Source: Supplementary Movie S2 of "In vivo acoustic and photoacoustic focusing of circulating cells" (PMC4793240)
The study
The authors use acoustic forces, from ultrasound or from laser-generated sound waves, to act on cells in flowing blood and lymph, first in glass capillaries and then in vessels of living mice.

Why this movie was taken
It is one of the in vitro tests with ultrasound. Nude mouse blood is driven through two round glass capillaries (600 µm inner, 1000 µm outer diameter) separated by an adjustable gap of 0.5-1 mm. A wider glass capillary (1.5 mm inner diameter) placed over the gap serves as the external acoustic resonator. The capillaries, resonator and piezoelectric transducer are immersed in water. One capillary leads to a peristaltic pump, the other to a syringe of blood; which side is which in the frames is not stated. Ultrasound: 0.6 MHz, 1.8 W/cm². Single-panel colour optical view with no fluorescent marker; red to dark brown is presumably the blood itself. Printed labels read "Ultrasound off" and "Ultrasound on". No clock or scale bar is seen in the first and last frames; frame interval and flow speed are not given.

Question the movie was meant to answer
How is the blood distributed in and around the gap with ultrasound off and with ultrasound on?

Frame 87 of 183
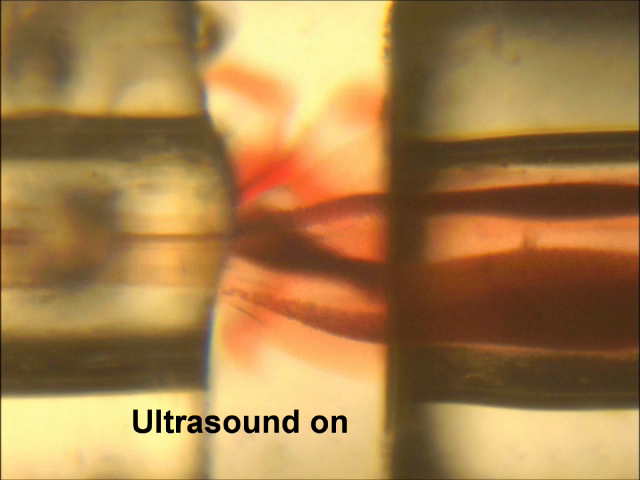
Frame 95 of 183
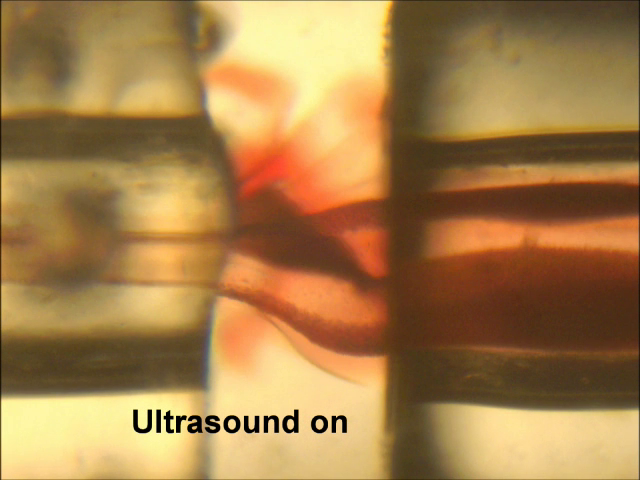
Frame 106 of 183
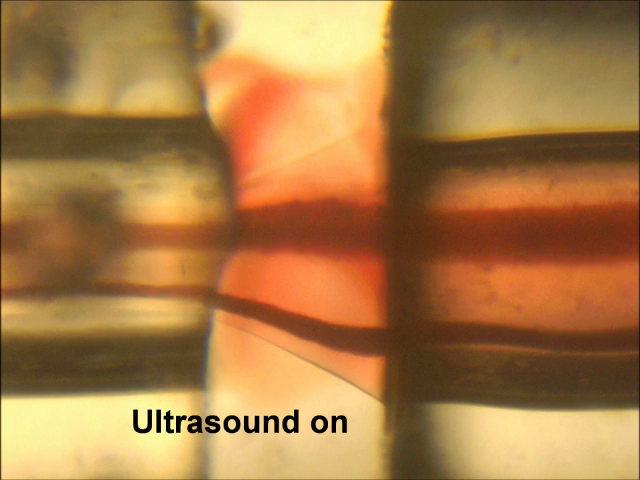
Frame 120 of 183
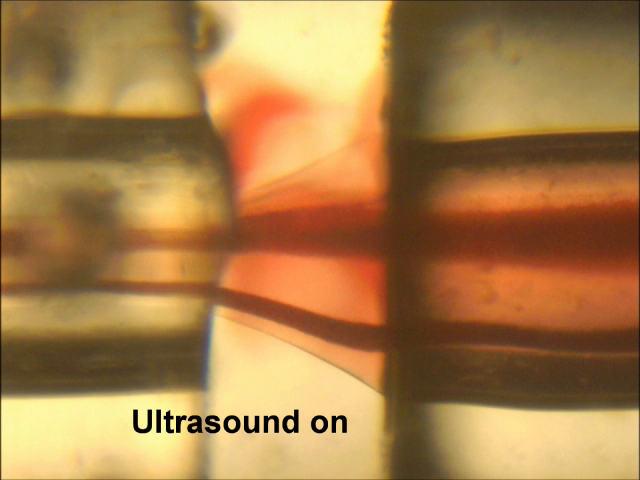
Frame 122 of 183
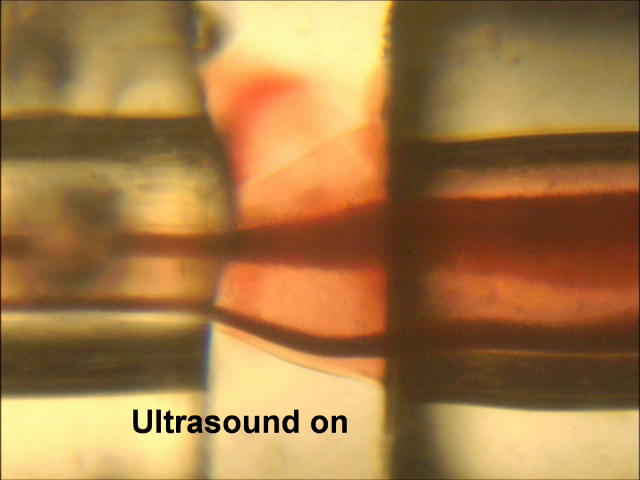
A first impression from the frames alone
The second strand follows the border between blood-tinted fluid and clear water, so it may be wall-layer cells carried on a streamline. Seen: the strand leaves the supply lumen against its lower wall. In the receiving capillary it lies at the border of tinted fluid, with clearer fluid between it and the wall. When its cells nearly vanish there (87-89), a faint tint border remains at about the level where a thin strand reappears at 94-95. From 106 it moves sideways with the thickness of the clear layer. Inference: cells settled or packed on the supply wall peel off at the lip and are lifted by incoming water. Acoustic force acts chiefly on cells, so a border that survives loss of the cells favours a flow-set path over a second pressure node. Acoustic concentration upstream remains possible. The strand's position could then serve as a built-in gauge of how much outside fluid is taken in.

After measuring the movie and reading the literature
Side strand of blood beside incoming clear fluid
In ten separate still pictures of blood crossing a gap between two tubes with ultrasound on, a thin side strand in the second tube always lies at the edge of a clear layer of varying thickness, which fits smooth flow setting its path there, but no test in the movie separates flow from sound and the paper itself shows a similar double stream that it attributes to sound.

What the movie cannot decide comes first. There is no matched sound-off run with transparent blood, no frequency change, no flow measurement and no stated gravity direction. The cause of the strand and of its path is therefore untested.

What is seen is narrower than the first reader's wording but real. Blood runs from right to left. With sound on, the supply tube holds separate dark streams; the lowest lies along its lower wall. In the receiving tube this strand sits between orange-tinted fluid and a clearer layer along the glass. Frames 140-173 repeat 106-139, leaving ten independent late stills. In 10 of 10, with strand and border located separately, the border is 3-7 pixels wall-side of the strand centre, although the clear layer varies from 17 to 39 pixels. The supply strand moves only 2.5 pixels and does not predict the receiving strand. In the one still where the cells nearly disappear (89), the tint border remains.

Several results go the other way. Across the gap the strand lies well inside the tinted zone in 10 of 10 late stills, by 16-64 pixels near the receiver. It runs near the border, not on it. The main stream's expected narrowing is not significant (rho=-0.55, p=0.10), and the thin line in the gap does not predict the clear layer. A sound-off still (72) that seemed to show a water layer proved to contain tinted fluid (green/red 0.58-0.68, against 0.80-0.85 in the sound-on layers).

A flow-set path in the receiving tube remains the best reading, about 65%. The peeling of settled wall cells is not supported: sound-off wall rims are similar at top and bottom. The paper's Supplementary Fig. 7b shows a very similar double stream in a tube, labelled as acoustic nodes, so sound may well make the streams upstream. Simple node spacing argues against two nodes in a 0.6 mm tube at 0.6 MHz, but it would equally argue against that published figure, so it is not decisive.

The paper's Fig. 2d shows streams and clear layers without comment. An outer border set by the ratio of aspiration to injection is known from microfluidic probes (PMC4500946). What is left as new is a possible example in blood, from one preparation. The strand as a gauge of water intake is an idea to test, by varying suction with sound off in dilute blood.

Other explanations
1. Sound creates the two streams in the supply, flow then carries them (about 45% for origin; compatible with a flow-set path). For: Supplementary Fig. 7b shows a thin upper and a thick lower stream with a bright rim at the lower wall, labelled 'Nodes', closely resembling the supply tube at frames 73-89. Against: that figure is captioned 100 µm and 7.28 MHz; no frequency test here.
2. Sound holds the strand in place in the receiving tube at a second node (about 15%). For: authors' two-node label. Against: it moves with the clear layer while the supply strand stays. Half a wavelength at 0.6 MHz is about 1.25 mm (established sound speed), more than the 0.6 mm lumen, and bands should be half a wavelength apart. But the same arithmetic gives about 0.1 mm, one lumen, for Fig. 7b where two nodes are claimed, so harmonics or wall modes must be allowed and this argument is weaker than it looks.
3. Cells or tinted fluid held at the border by an acoustic impedance difference (about 10%). For: fluids and cells rearrange by impedance. Against: there red cells go to the node; here the strand is inset in the gap.
4. Optical edge or tube refraction (about 10%). For: positions are seen through curved glass, and the gap-to-tube convergence may be partly optical. Against: dark strand is continuous through supply, gap and receiver.
5. Drift or replay as the source of the co-variation: excluded as main cause; wall fixed, replays removed.

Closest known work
Nearest, opened: PMC4500946, microfluidic probe: liquid injected into an open gap, confined by surrounding liquid and taken up again; the envelope is a streamline set by the aspiration-to-injection ratio. Same: outer border as a flow-ratio readout. Differs: planar, no cells, no sound. Left as new: only an unproven example with blood strands between two tubes in an ultrasound device.
Also opened: PMC9229591, blood-stream border in a coflow channel as a viscosity and pressure readout; PMC7463700, blood focused at one node in a 700 µm square capillary at 1.153 MHz; PMC11021555, blood components arranged by impedance at a barrier medium; source PMC4793240.
Not opened, abstract only: PMC4873643, PMC2794887. One search for acoustic blood transport across a gap found no similar device.

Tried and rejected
First draft used frame 72 as a sound-off water-sheath control; colour measurement showed tinted fluid (0.58-0.68 against bath 1.0), so withdrawn. First draft gave the second node 5% on spacing alone; raised after opening Supplementary Fig. 7b. First strand search depended on the border; repeated with independent searches. Strict repeat search at 0.6 grey levels missed the loop; comparing stills found it. Thin-line tracking at x=360 scattered 370-393. Top/bottom rim test for settling inconclusive. Strand-to-edge tracking at x=300 failed in a check (label text lies near the reference rows) and is not used. Fig. S7b resembles but does not match any still compared by eye.

